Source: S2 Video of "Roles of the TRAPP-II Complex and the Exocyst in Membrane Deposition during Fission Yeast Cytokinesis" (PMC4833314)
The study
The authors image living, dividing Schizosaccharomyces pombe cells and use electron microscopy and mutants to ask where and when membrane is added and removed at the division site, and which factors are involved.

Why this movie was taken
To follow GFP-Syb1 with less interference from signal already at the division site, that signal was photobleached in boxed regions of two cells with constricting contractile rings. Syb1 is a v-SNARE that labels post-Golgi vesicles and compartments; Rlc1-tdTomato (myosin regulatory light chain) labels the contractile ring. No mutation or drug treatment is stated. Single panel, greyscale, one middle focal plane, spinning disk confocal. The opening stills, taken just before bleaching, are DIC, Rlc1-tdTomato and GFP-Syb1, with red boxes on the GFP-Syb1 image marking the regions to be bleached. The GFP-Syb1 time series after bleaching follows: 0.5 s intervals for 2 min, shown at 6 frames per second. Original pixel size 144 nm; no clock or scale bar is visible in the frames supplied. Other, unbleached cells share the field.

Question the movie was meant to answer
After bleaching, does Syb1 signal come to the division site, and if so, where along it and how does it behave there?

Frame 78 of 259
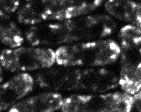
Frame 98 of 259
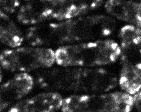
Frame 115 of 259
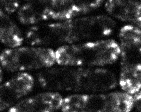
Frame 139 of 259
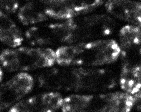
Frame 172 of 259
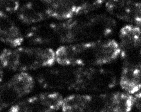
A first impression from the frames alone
Two parked Syb1 puncta come together and join the furrow within about a second. Seen: two puncta wait beside the plane, meet, cross and leave a short bright stripe that lasts 2 to 3 s before loosening. Inference: carriers may be held in a waiting zone beside the furrow and released together, rather than arriving singly. The entry point lies outside the earlier ring edge and inside the rim, so neither the rim nor the leading edge alone describes delivery.

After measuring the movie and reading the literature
A vesicle spot docks briefly at yeast furrow
In one dividing yeast cell a newly arrived vesicle-marker spot hopped onto the division plane and faded about three seconds later; a second spot beside it probably stayed where it was, the paper's own figure shows this event, and nothing here shows that vesicles queue and are released together.

Fission yeast build new membrane between daughter cells from carriers bearing the v-SNARE Syb1. The first reader saw two puncta waiting beside the furrow of the lower bleached cell, then meeting and joining it, and proposed a waiting zone with joint release.

The tests that this idea needs came out against it or could not be run. First, both puncta must move. A fit of the three sites shows the lower punctum losing about 60 units as the landing site gains about 58, while the upper, parked punctum falls only to its level before frame 122. One mover is enough. A simpler detector had suggested that both sites emptied, but it misses spots beside a brighter neighbour. The upper site does drop by 18 units at that step, so a partial contribution remains possible. Second, the mover must have waited: the lower punctum was visible for only about 2.5 s. Third, pauses near 1 um should be in excess: they are not in the two Syb1 cells, although track counts are 11 and 9. Fourth, paired release should recur: 4 of 21 flashes in two Syb1 cells have two donors on one side, no more than chance. Two Ypt3 cells have long-lived spots near the plane, with 5 and 8 tracks, too few to build on. Tether or motor mutants and 3D tracking are not available for this question.

What is seen, in one event in one cell, is solid. A punctum 1.0-1.2 um away reaches the furrow side at frame 127, forms a slanted stripe 8.5-14 noise units high for five frames, and fades. The rest of the plane does not change. The plane keeps no measurable gain by frame 136. Fusion with spreading, brief contact, or loss of focus all fit; cause and fate are untested.

The source paper already shows it. Fig 2D,E carry the same cell, rotated, and panels labelled 62-65.5 s match frames 125-132 by eye. The authors follow one vesicle that stays still for 1.5 s before its signal spreads, which agrees with the fit. Entry between ring edge and rim is their Fig 2F result from seven cells. Their time labels appear to include the 18 still frames, about 9 s late; this is my inference. Figs 3, 7 and 8 were also viewed and do not show a waiting zone.

Verdict: a real docking event that is already illustrated, most simply by one carrier, with no support for queued release.

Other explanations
1) Both puncta, or part of punctum 1, coalesce and touch the plane together, as the reader saw. For: detector loses both maxima in frames 127-132; upper site falls by 18. Against: the fall only returns it to its level before frame 122, and it is filled afterwards. About 0.2.
2) Waiting zone with coordinated release. Its tests: two movers (against); excess of long pauses near 1 um (tracks >=5 s, 0.27 and 0.33 at 0.9-1.4 um in the two Syb1 cells, n=11 and 9, v. 0.29-0.52 farther out: no excess); repeated paired donors (4 of 21 flashes in two Syb1 cells have two same-side donors, null 12% and 26%: no excess). Tether or myosin mutants and 3D: cannot be run. About 0.02.
3) Punctum 2 leaves focus as an unrelated spot enters at the plane. For: single plane, 0.5 s steps; most flashes have a chance 'donor' (null 65-80%). Against: matched amplitudes, intermediate position (83,77) at frame 126. About 0.1.
4) Noise or display artefact: 8.5-14 sd over five frames, far plane unchanged. <0.03.

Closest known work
PMC4833314 (opened; source): same event in Fig 2D,E, same pause and spread, same entry between ring and rim. Left as new: only that a second compartment sits beside it, and that the plane keeps no lasting gain. PMC9671497 (opened by keyword; S. cerevisiae): vesicles tether about 5 s before fusion with exocyst retained; a pause at the membrane, not 1 um away. PMC12574955 (opened by keyword, no match; abstract only): Ync13-Rga7-Rng10 in vesicle targeting at the S. pombe division site. PMC12578440 (not opened, abstract): septins place the exocyst at the rim. Four searches found no report of a furrow-side waiting zone with grouped release.

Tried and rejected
1) My own first reading, that both puncta merge and the parked one returns: rejected after the three-site fit. 2) Dwell against distance: no Syb1 excess near 1 um. Contrary values, all small: Ypt3 low cell 0.8 of tracks >=5 s at 0.9-1.4 um (n=5), Ypt3 mid cell 0.88 at 0.5-0.9 um (n=8); different marker, and these cells' plane is crowded. 3) Arrival tracking: 2 in lower Syb1 cell (frames 128 and 228), 0 upper, 3 Ypt3; it links a merging pair as one, so it cannot count pairs. 4) Flash and donor search: this finds the known event (frame 126, donors 12.3 and 5.8 sd), but at least one donor occurs by chance in 65-80% of random Syb1 positions, so donor counts carry little weight. The 5.8 sd second donor is the upper site's fall from its 122-126 peak. 5) Bleaching, duplicate frames, saturation: global mean falls from 65 to 35 over the movie, too slow for a 3 s event.

